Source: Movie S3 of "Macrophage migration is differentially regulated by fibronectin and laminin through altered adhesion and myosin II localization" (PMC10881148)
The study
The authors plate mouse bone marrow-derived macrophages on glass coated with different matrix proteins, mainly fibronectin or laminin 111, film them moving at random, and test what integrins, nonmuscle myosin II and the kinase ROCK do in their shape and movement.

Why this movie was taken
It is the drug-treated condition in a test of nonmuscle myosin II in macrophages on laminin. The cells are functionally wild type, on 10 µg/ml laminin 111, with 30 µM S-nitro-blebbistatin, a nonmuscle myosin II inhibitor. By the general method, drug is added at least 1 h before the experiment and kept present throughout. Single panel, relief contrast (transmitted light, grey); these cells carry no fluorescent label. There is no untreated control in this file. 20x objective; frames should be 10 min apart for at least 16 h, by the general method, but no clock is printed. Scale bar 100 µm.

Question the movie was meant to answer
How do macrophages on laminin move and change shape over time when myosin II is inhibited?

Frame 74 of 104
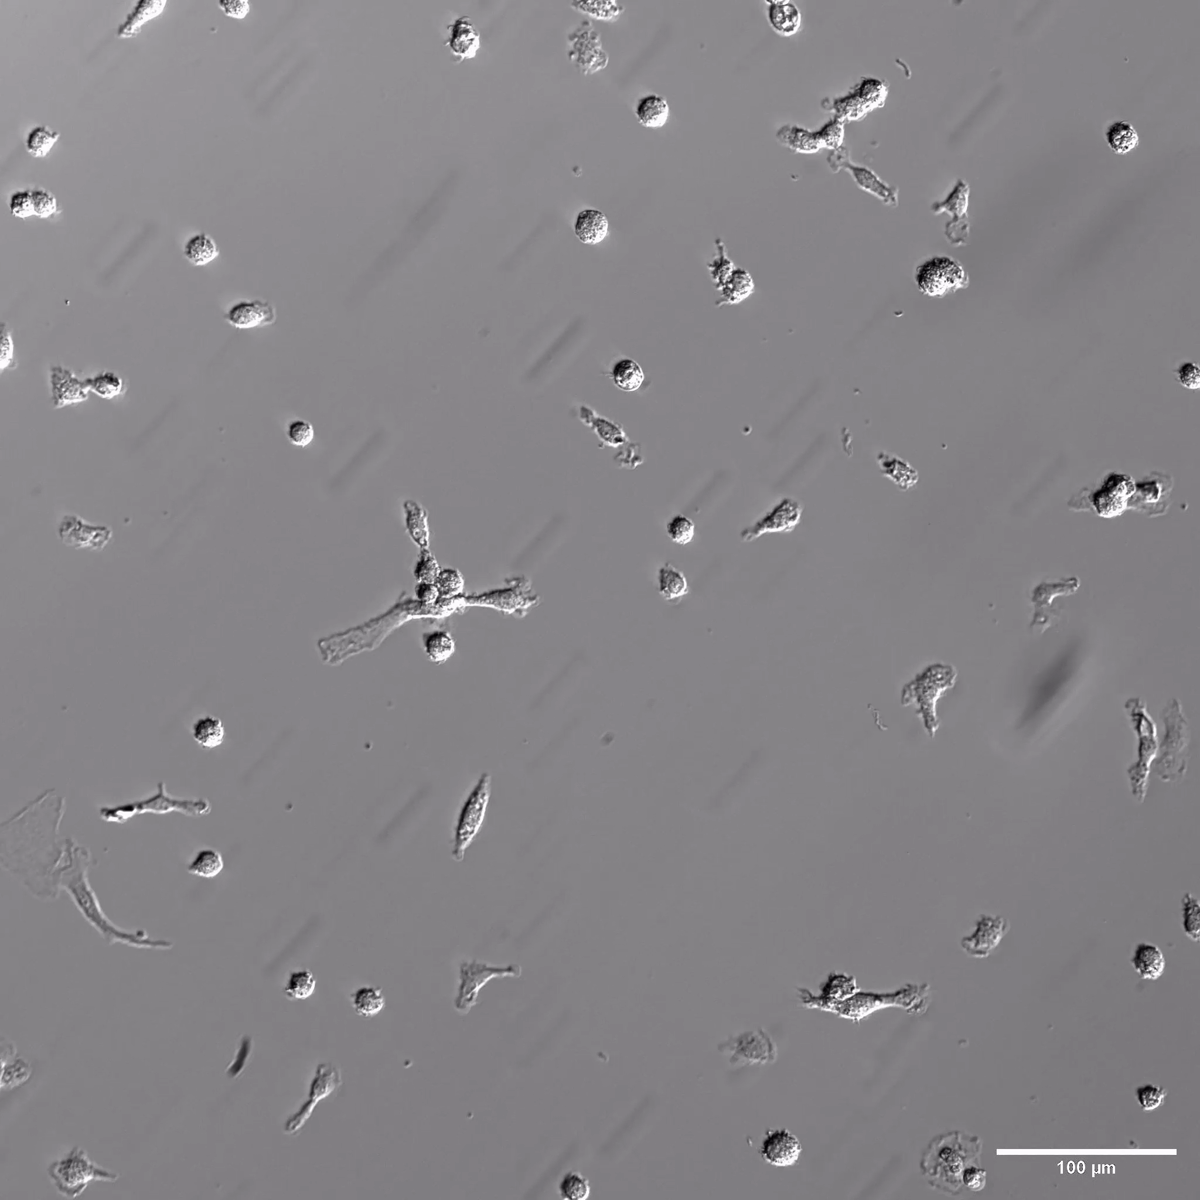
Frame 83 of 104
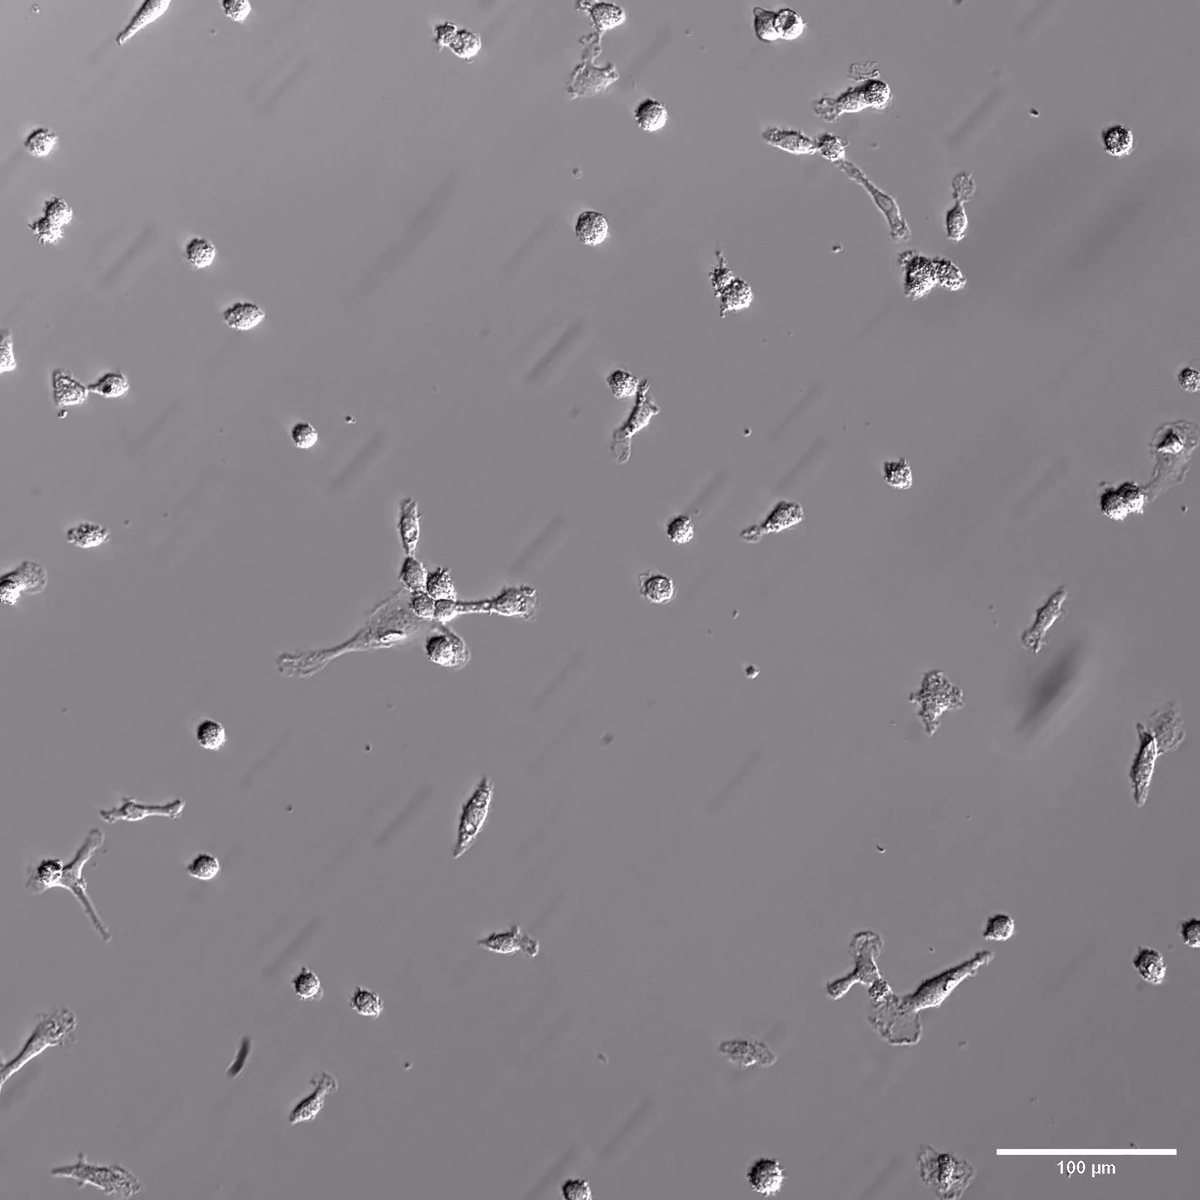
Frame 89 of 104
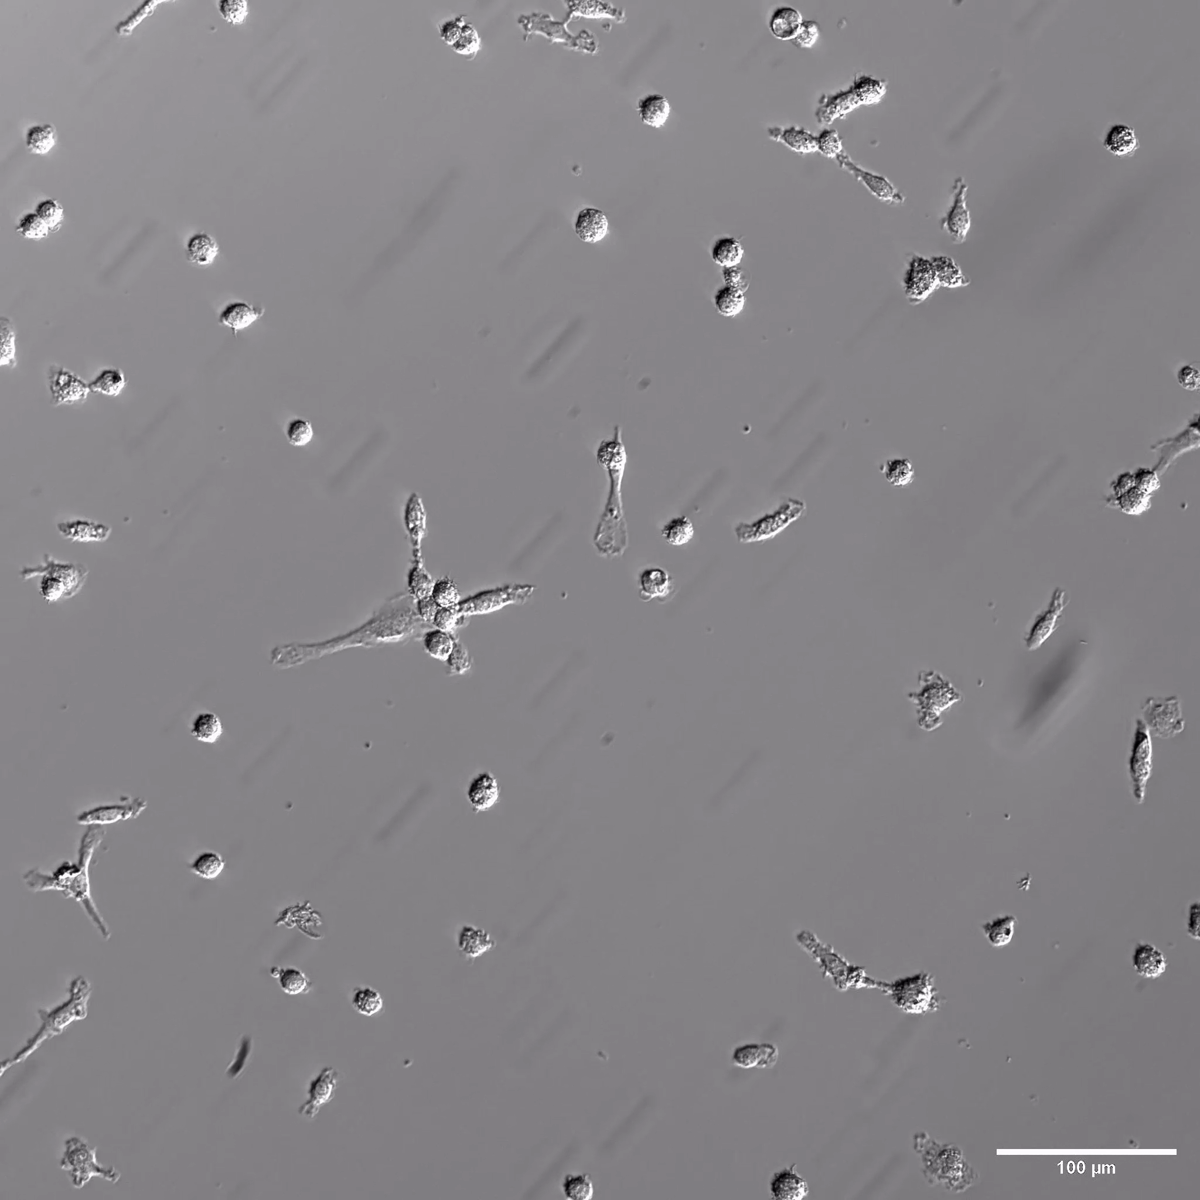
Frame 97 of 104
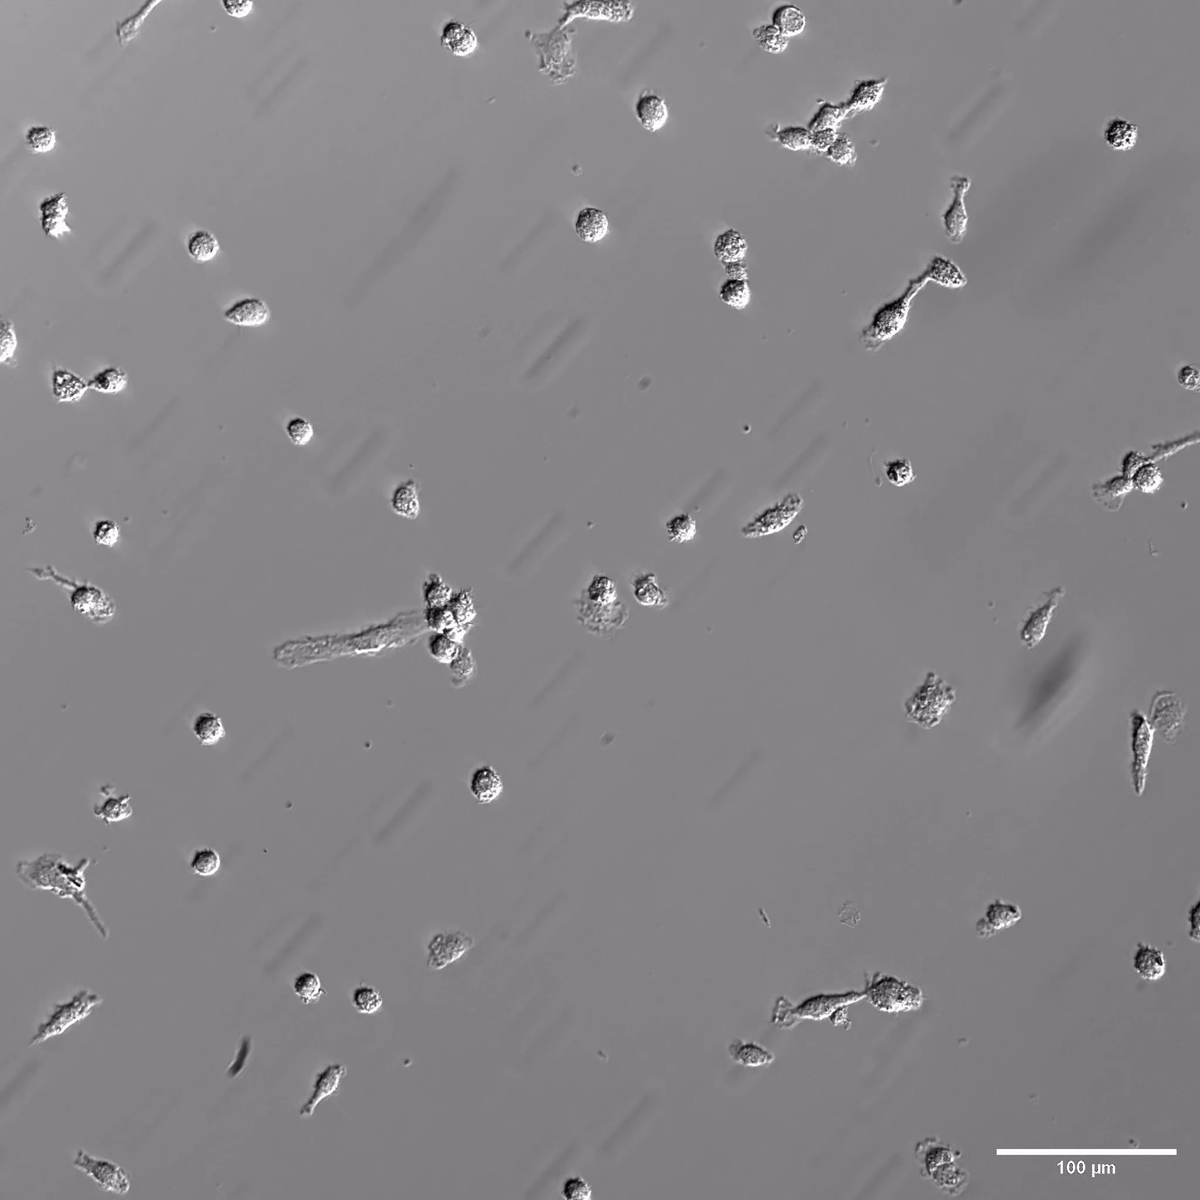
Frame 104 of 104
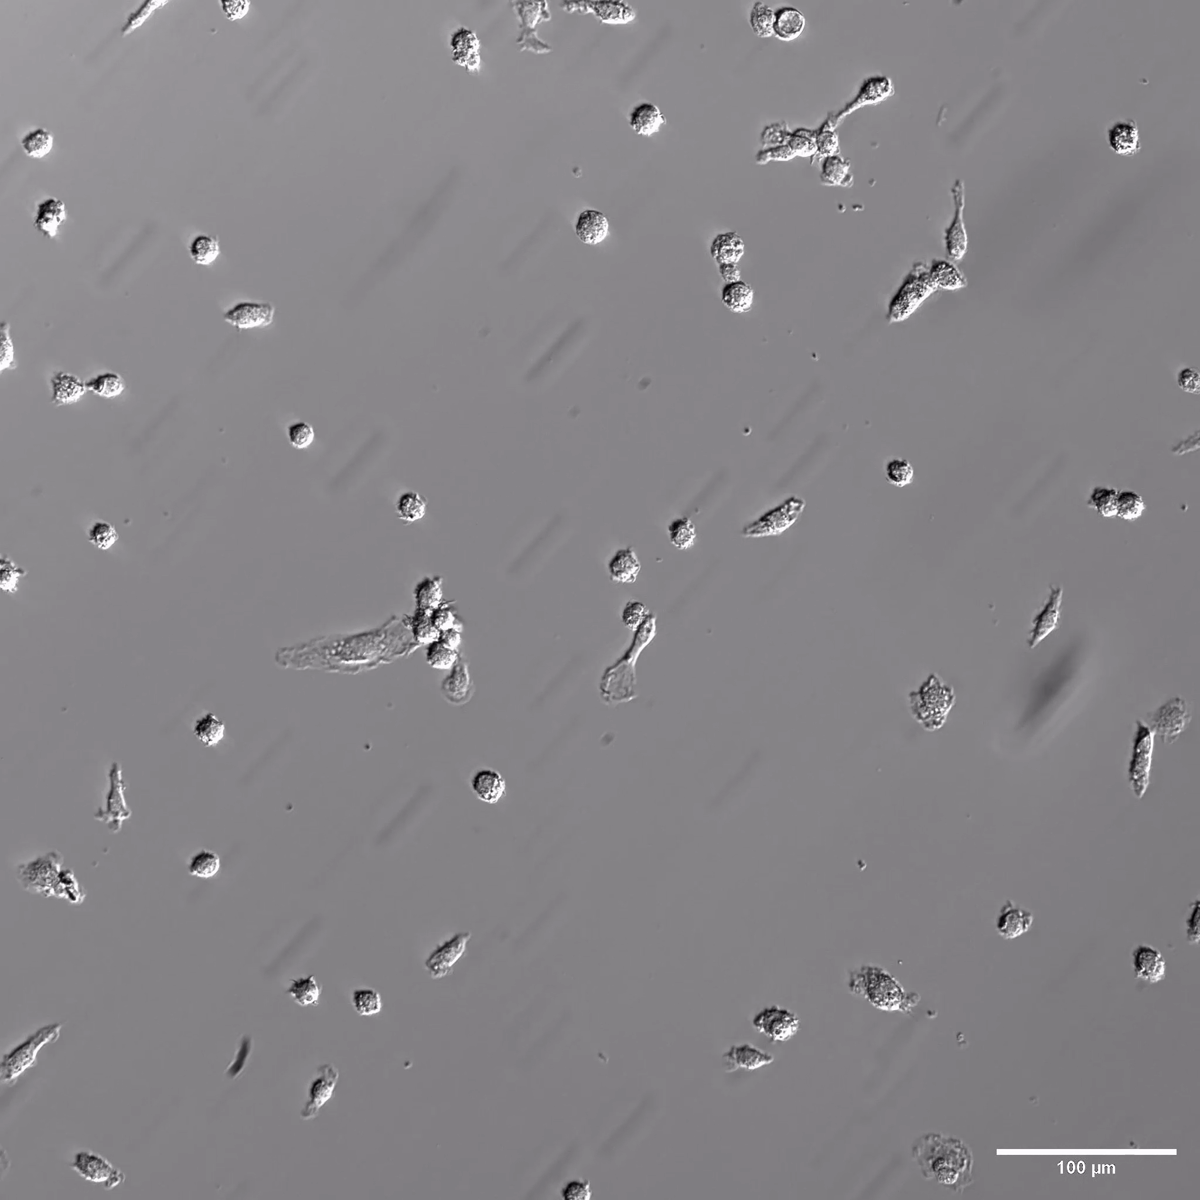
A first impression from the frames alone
A cell round for about 8 h changes when a crawling cell reaches it, merges into one outline, then is carried away. The carried round cell has a traceable past. It is the upright spindle whose lamella swapped ends early in the movie. It rounded by about frame 27, with a smooth dark rim and a bright, vacuole-like interior, and then shifted only about 10–15 µm until frame 77. A crawling cell's lamella comes close at frame 77. At frame 80 the round cell looks granular and seems to have a faint lamella. At frame 83 the two touch. At frame 86 only one spindle outline can be resolved, with no separate sphere. By frame 89 a round body sits on the trailing half and is carried until the end. Towing fits, but so do attempted engulfment, partial fusion, or revival of a dormant cell that then crawls with its partner. Frame 86 is the key moment, because simple towing should leave a sphere visible throughout. The notes describe the towing but not the dormancy, the change in texture or the loss of the sphere.

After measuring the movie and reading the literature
Rounded macrophage bursts, then another carries it away
In one case, a macrophage that had sat round for about eight hours suddenly ballooned and shrank as if dying, before any visible contact, and a neighbouring macrophage then picked it up and carried it for about three hours without visibly merging with it or engulfing it.

What cannot be tested comes first: this is unlabelled transmitted light, so death, membrane continuity and uptake are inferred, and the whole sequence was seen once.

The first reader saw a round cell change on contact, lose its outline in a crawling macrophage, then ride away, and raised engulfment, fusion or revival. Every original frame gives another account.

The history is right. A spindle rounded at about frames 23-29 and can be followed without a break to frame 78 as a smooth, vacuolated sphere: nearly eight hours, allowing for a duplicate frame every 15.

Between frames 78 and 79 it changed in one step. Its texture fell (SD 64 to 51), its body was smaller by frame 80, and two thin clear balloons stood out until about frame 82. The 'lamella' at frame 80 is one of these. The crawling cell was 15 to 10 µm away over that step, and the outlines joined only at frame 83. Visible contact therefore came after the change, although the crawler had been near since frame 68, so an influence at a distance or by fine filopodia stays open. Published macrophages in secondary necrosis look alike.

The merger is not there. In 9 of 9 frames 83-91 a rimmed sphere of 12-14 µm lies beside or on the crawler. It is least clear at frame 86, where the circle fit is weakest, which explains the first reading. Carriage lasts from frame 84 to the end, about 3.2 h, and the body is still separate. Fusion is very unlikely; attempted engulfment is possible but incomplete.

Is it special to the drug? Probably not. An untreated laminin macrophage carries a sphere through sampled frames 10-104, about 15 h, and other bodies are carried in this movie. None of those was seen to balloon first. A second round cell lost its texture without ballooning and was never carried. So a link from ballooning to capture rests on 1 of 1 and is not shown. A texture-drop search found no balloon event among 29 control tracks; the same search recovers the known event, at rank 7 of 49, so it can find one but is not specific.

The paper does not discuss this. Dead cells were filtered from its automated tracks, and Figure 4 stops at frame 31. Supplemental Figure 3 is fibronectin.

Conclusion: a real lytic-looking collapse followed by towing, without a merger, mostly ordinary. A membrane-impermeant DNA dye and two-colour membrane labels would settle death and uptake.

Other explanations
1. The neighbour triggers the change (about 12%). For: the crawler stayed within 10-20 µm for most of the ten frames before; soluble or fine filopodial influence is possible. Against: a gap of 15 to 10 µm over the step.
2. Partial or attempted engulfment during the carry (about 35%, compatible with the main explanation). For: the body overlaps the crawler at frames 86-87 and 93-101. Against completion: it still protrudes 3.2 h later.
3. Cell-cell fusion (about 2%). Against: sphere and dark boundary in 9 of 9 frames.
4. Revival, or a living cell that blebbed and then moves with its partner (about 6%). For: other round cells re-spread (tracks 1 and 3). Against: no lamella of its own after frame 79; the frame 80 'lamella' is a pair of balloons.
5. Swapped identity or late arrival (under 2%): unbroken series.
6. Display or compression artefact (under 2%): nearby fixed debris is unchanged, and the duplicates fall at 76=77 and 91=92.

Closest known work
Nearest: PMC5216131 (passages opened): macrophages, including bone marrow-derived ones, go from apoptosis to secondary necrosis with blebbing, then swelling and membrane ballooning, in time-lapse. Same: cell type and balloon look. Differs: virus or etoposide stimulus, molecular tests, and no carriage in the passages read.
PMC6994697 (passages opened): label-free imaging separates apoptotic from lytic death; lytic cells show large blebs, swelling, rupture. Differs: prostate cell lines.
PMC8585483 (passages opened): blebbistatin did not significantly change macrophage uptake of 9 µm opsonised particles but enriched cups stalled beyond 90% engulfment; earlier studies it cites range from no effect to a 40-80% fall. Differs: beads; here the body protrudes almost wholly.
PMC4669715 and PMC7408610 (search openings only): tethering receptors secure apoptotic cells before engulfment.
Left as new: only the filmed sequence of ballooning, pick-up and hours of towing of a same-type cell, n = 1. I found no paper filming it, in title-and-abstract searches only.

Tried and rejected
Loss of the sphere at frame 86: rejected by full-resolution frames and a circle fit. Visible contact as cause: none at the time. Lamella at frame 80: balloons. Identity swap: unbroken series. Drug-specific tow: untreated carriage. 'Only ballooned bodies are carried': not supported, since other carried bodies were not seen to balloon. An earlier idea that a neighbouring living round cell is an internal control for selective pick-up was dropped: one encounter, contact uncertain. The first control trawl failed for lack of tracks; the loosened version is now calibrated on the known event.

